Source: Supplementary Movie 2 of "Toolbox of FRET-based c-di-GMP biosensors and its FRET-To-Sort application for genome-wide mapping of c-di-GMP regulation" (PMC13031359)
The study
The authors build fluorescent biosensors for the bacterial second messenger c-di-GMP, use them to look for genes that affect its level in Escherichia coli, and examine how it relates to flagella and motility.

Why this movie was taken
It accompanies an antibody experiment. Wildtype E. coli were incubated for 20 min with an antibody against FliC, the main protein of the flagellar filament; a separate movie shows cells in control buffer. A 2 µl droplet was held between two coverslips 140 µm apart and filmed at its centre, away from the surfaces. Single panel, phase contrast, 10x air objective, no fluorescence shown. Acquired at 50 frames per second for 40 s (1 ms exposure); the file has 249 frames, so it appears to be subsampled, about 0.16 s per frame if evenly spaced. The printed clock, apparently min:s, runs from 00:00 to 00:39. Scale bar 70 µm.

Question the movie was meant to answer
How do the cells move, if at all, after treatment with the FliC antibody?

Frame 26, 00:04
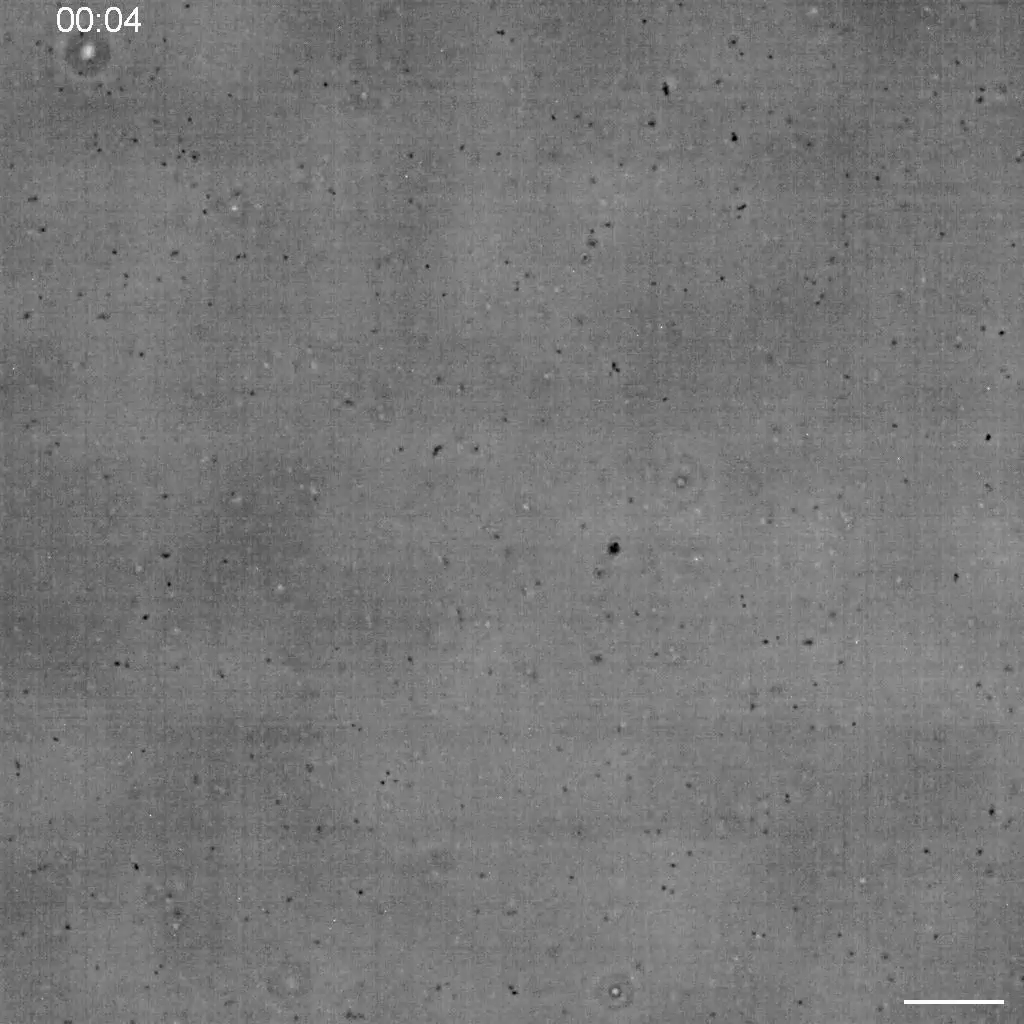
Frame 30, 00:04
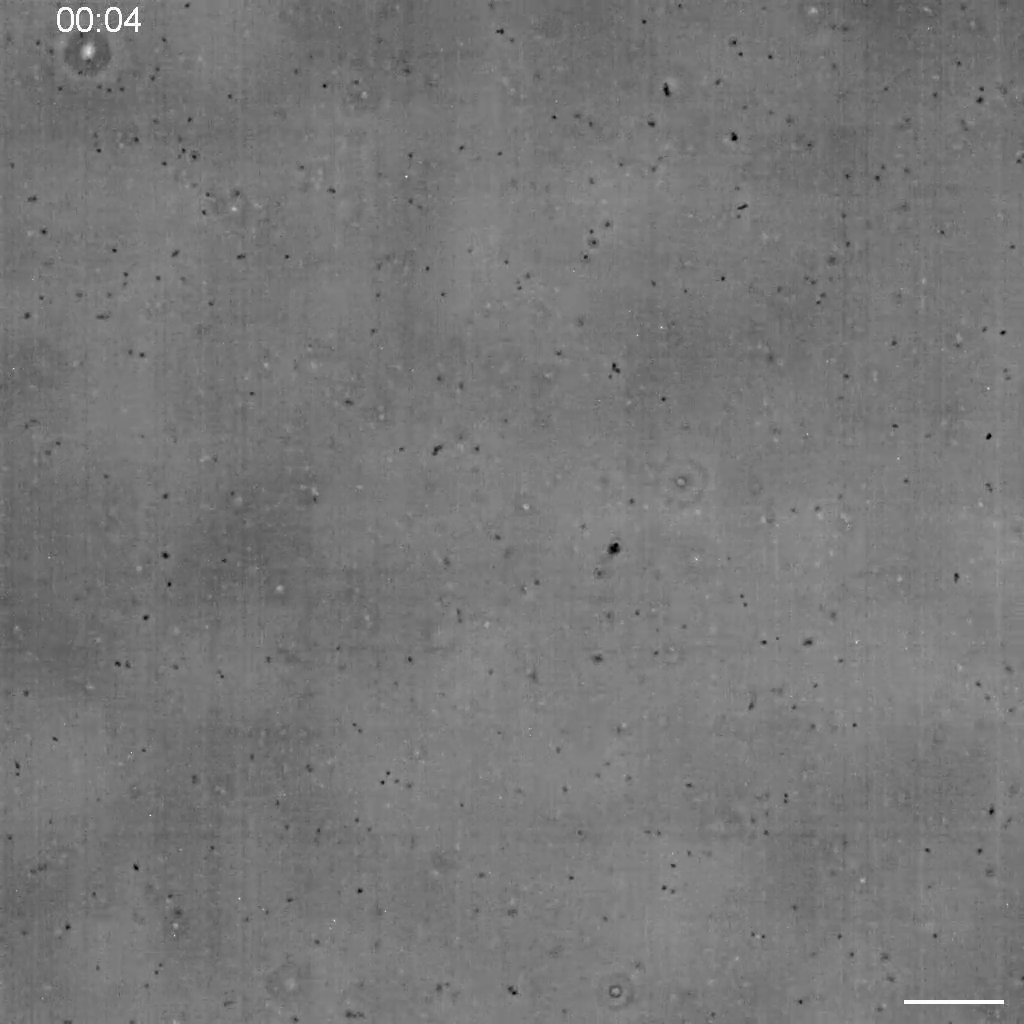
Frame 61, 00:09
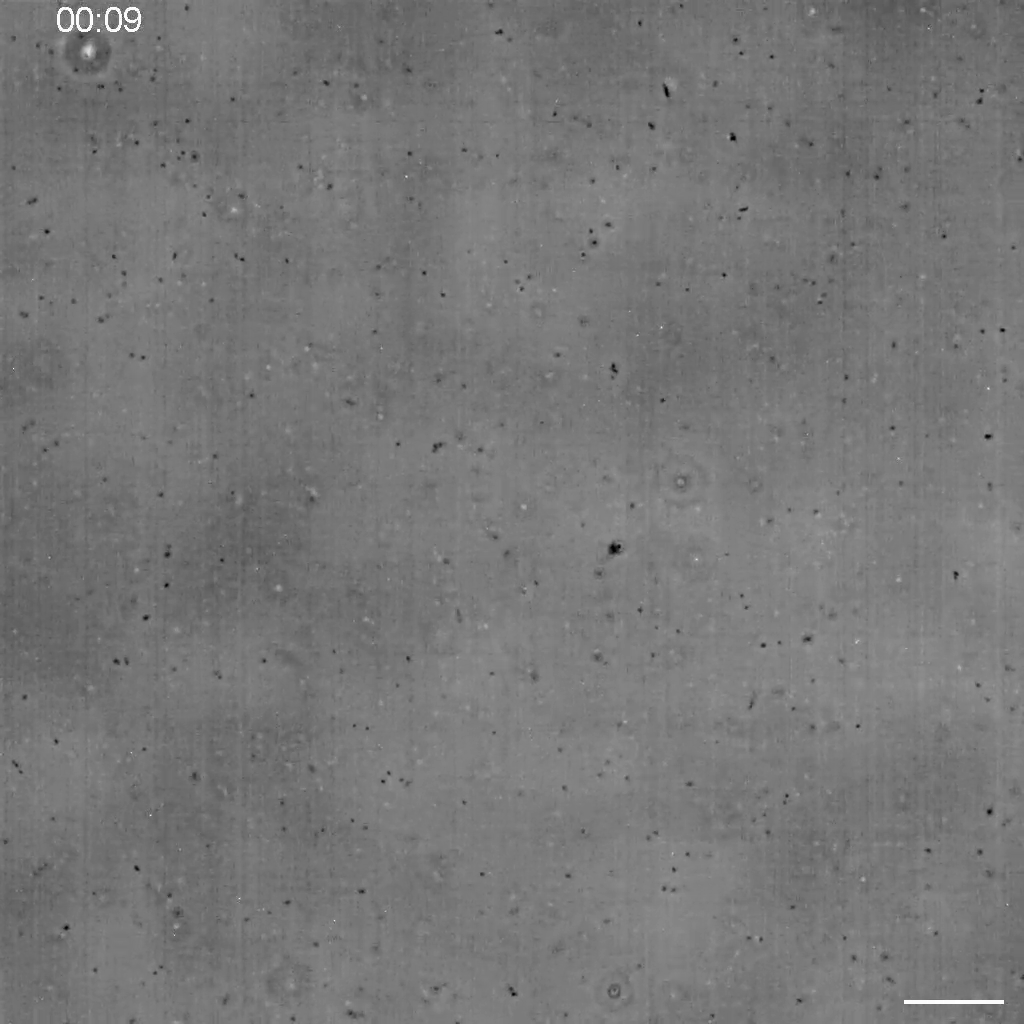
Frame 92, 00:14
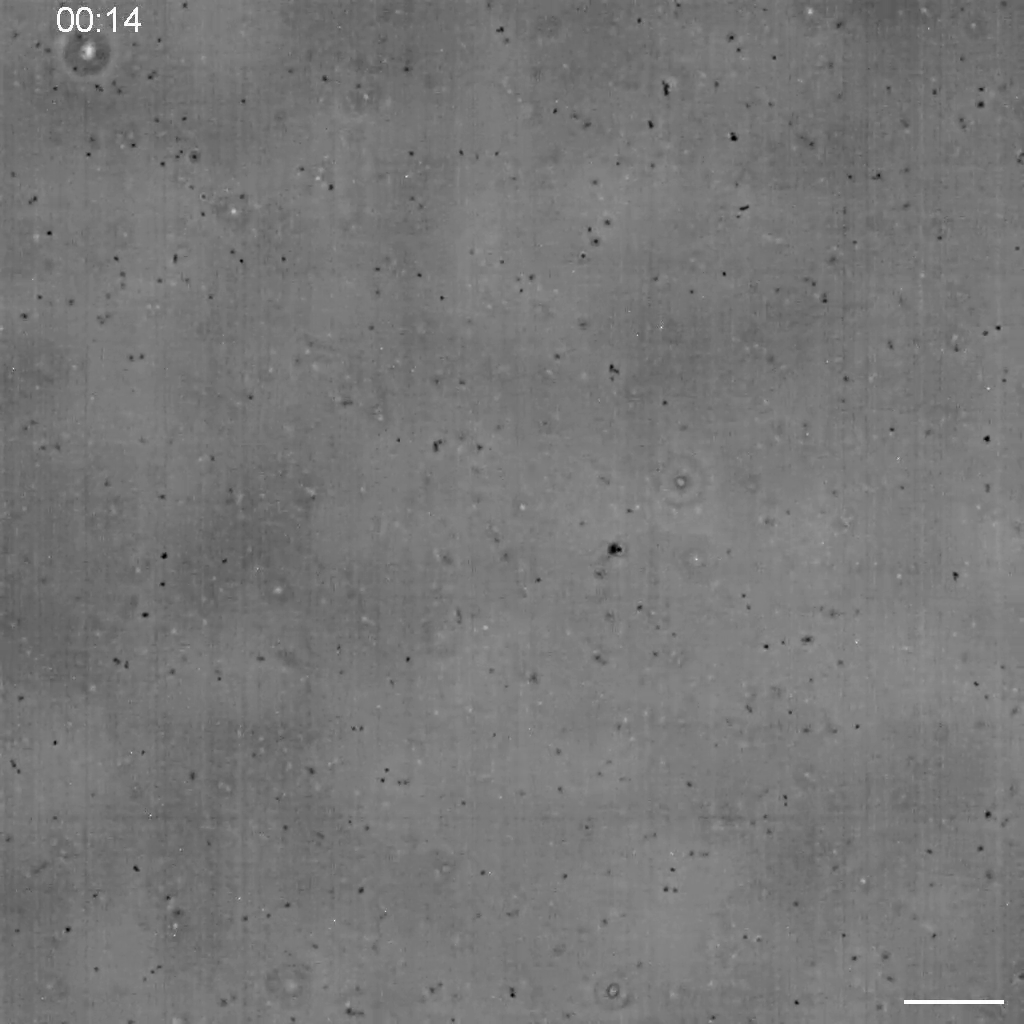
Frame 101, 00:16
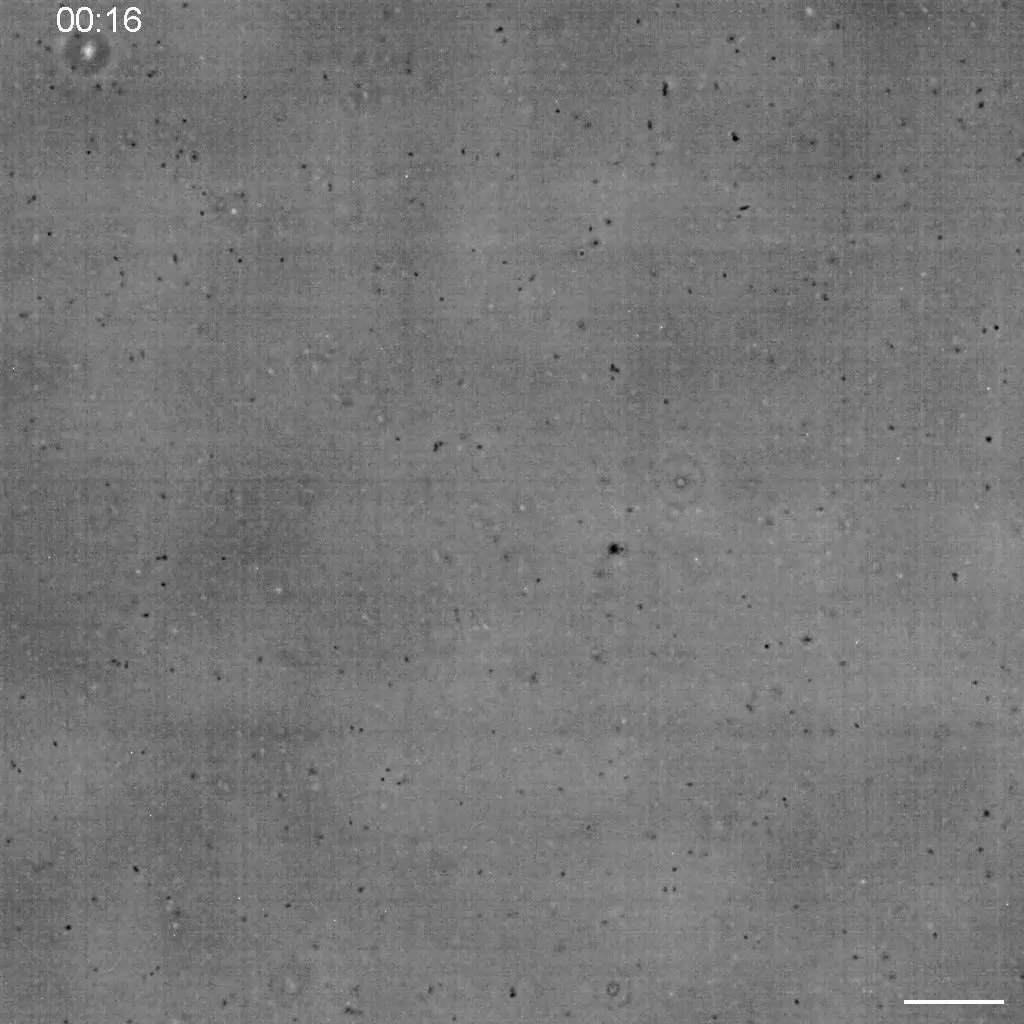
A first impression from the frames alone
An anchored-looking jointed pair opens, folds and bends repeatedly while its centre stays put. Frames: the body is compact early, opens into two parts by about frame 50, folds to one dark spot near frames 92-93, reopens by frame 100, bends at its junction through about frame 149, is compact again around frames 176-201, extends to about 10 µm by frames 220-234 and folds once more by frame 249. Earlier measurements in the notes give about 17° of turning in 0.8 s, some three times that of other bodies of similar length, with reversals. Knowledge: a rigid rod this long should turn more slowly by thermal motion alone, and division takes far longer than a second or two. Inference: two cells probably joined by a compliant link such as crosslinked filaments or their hooks. Residual motor torque acting against that link, with direction reversals, is less likely but would be the more interesting reading, because it would mean motors still work inside jammed filaments.

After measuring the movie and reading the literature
A linked-looking bacterial chain tumbles at random
After antibody treatment stopped E. coli swimming, one small chain of cells seemed to open and fold for 40 seconds, but measurements suggest mainly random three-dimensional tumbling that is sometimes seen end-on, with no sign of motor drive and no firm proof of a working joint.

What is missing should come first. Whether motors contribute cannot be tested here: that needs paralysed cells, an uncoupler and the full-rate recording. The claim concerns one body, followed for 40 seconds.

The antibody movie shows stopped cells. In the control, cells draw long swimming tracks; with antibody, bodies diffuse at a median 0.16-0.23 µm2/s with almost no drift. One body left of centre appears to open and fold.

The shape change is real. A dark elongated part carries a satellite, and the outline alternates between a compact spot and a chain, with three compact visits. Total darkness hardly changes. It is not anchored: it moves as freely as its neighbours and ends 3.8 µm away.

Most of the 'folding' looks like foreshortening. As the body shortens, main part and satellite separation shrink nearly in proportion until the resolution limit. A chain turning its end toward the viewer does this; a flat fold would leave the longer arm in view.

Turning is quick at first and then ordinary. In 0.8 s the axis turns 15 degrees against a median 7 for 19 bodies of similar length, and more than all 38 synthetic rigid chains. By 3.2 s it has turned 19 degrees, close to the thermal value of 17.6. Steps are uncorrelated and net rotation is small, so nothing shows sustained drive.

The joint is uncertain. Its angle scatters more than in re-encoded rigid chains, 13.6 against 3-5 degrees, but without memory from frame to frame; two other stretches give the same picture. A simple elastic hinge would show memory, and does not fit the turning better. Rigid and hinged models alike give only a 2-6% chance of this many and this much end-on time. The body was chosen for looking odd, so that is weak evidence, but it counts against a tidy thermal account. One other cluster in the movie does bend slowly and clearly, so flexible clusters exist.

I conclude, at about 80%, that this is a connected chain tumbling thermally. What connects it, crosslinked filaments or unfinished division, is not seen. Motor torque is neither needed for the long-lag motion nor excluded for a fast shake; I give it 6%.

The paper reports the loss of motility (Supplementary Fig. 12) and its authors infer no motor rotation; the passages retrieved do not discuss linked cells in this experiment. Antibody tethering of bacteria is known. The reader's anchored centre is wrong, repeated folding is mostly unsupported, and the compliant link remains possible but unproven.

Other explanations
1. Residual motor torque against the link. For: excess turning below 1 s; thermal models fall short at 0.8 s. Against: no persistence or net rotation, ordinary translation, long-lag turning near thermal. A shake faster than about 3 Hz cannot be excluded at 6 frames/s. About 6%.
2. Two unlinked cells overlapping in projection. For: depth is unseen. Against: separation stays under about 6 µm for 40 s and parts shrink in proportion; free cells at about 0.2 µm2/s each would part by several µm (inference). About 6%.
3. True folding at a hinge in the compact phases. For: 15% of time compact against 6% expected for a rigid rod; one other cluster clearly bends. Against: main part shortens too. A mixture with tumbling is possible; about 8% as the main cause.
4. Fit or coding noise as the source of the apparent bend. For: keyframes every 25 frames, no frame-to-frame memory, hinge models predict memory. Against: re-encoded rigid chains give less scatter, but they are cleaner than real cells. About 45% for the bend only; the tumbling is real.
5. One dividing or filamentous bent cell: cannot be separated from antibody linkage at 10x; compatible with the best explanation.
6. Drift or focus: median drift 0.5 µm in 16 s. Rejected.

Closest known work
Nearest opened: PMC10232770 (passages), IgA agglutination of Salmonella. Same: antibody links bacteria, proposed to tether them after collisions. Differs: O-antigen IgA, bulk sedimentation, no single-chain dynamics. Left as new: only the measured 40 s motion of one chain, which is expected physics.
PMC9133114 (passages): thermal hook fluctuations in E. coli, relaxed EI about 0.5-1 x 10^-25 N m2, 60 nm hook; I infer about 4 deg rms per relaxed hook, smaller than the apparent flex. Differs: bead on a flagellum.
PMC8929632 (passages): anti-flagellin antibody stops Bacillus cereus swimming; no linked cells described in passages read.
PMC4801366 (passages): flagellin antisera; agglutination mentioned, no motion of linked cells in passages read.
Recalled only, not found by searches: 1974 antibody-linked E. coli counter-rotating through working motors (Silverman and Simon). Sustained rotation is not seen here.

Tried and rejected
Two other pairs, near (118,664) and (222,680), were considered first and rejected. First bead fit returned nothing, rerun in a check. In that fit the satellite label swaps ends outside roughly frames 98-178, so bend was first measured in 103-160 and then refitted in 59-84 and 209-240. A short-lag diffusion estimate (0.045 rad2/s) overstated long-term turning. Bend of (614,368) unusable, fit noise 23 deg. The 61-body comparison includes merged neighbours and is rough. A passive elastic-hinge model was tried and did not fit better than a rigid one.

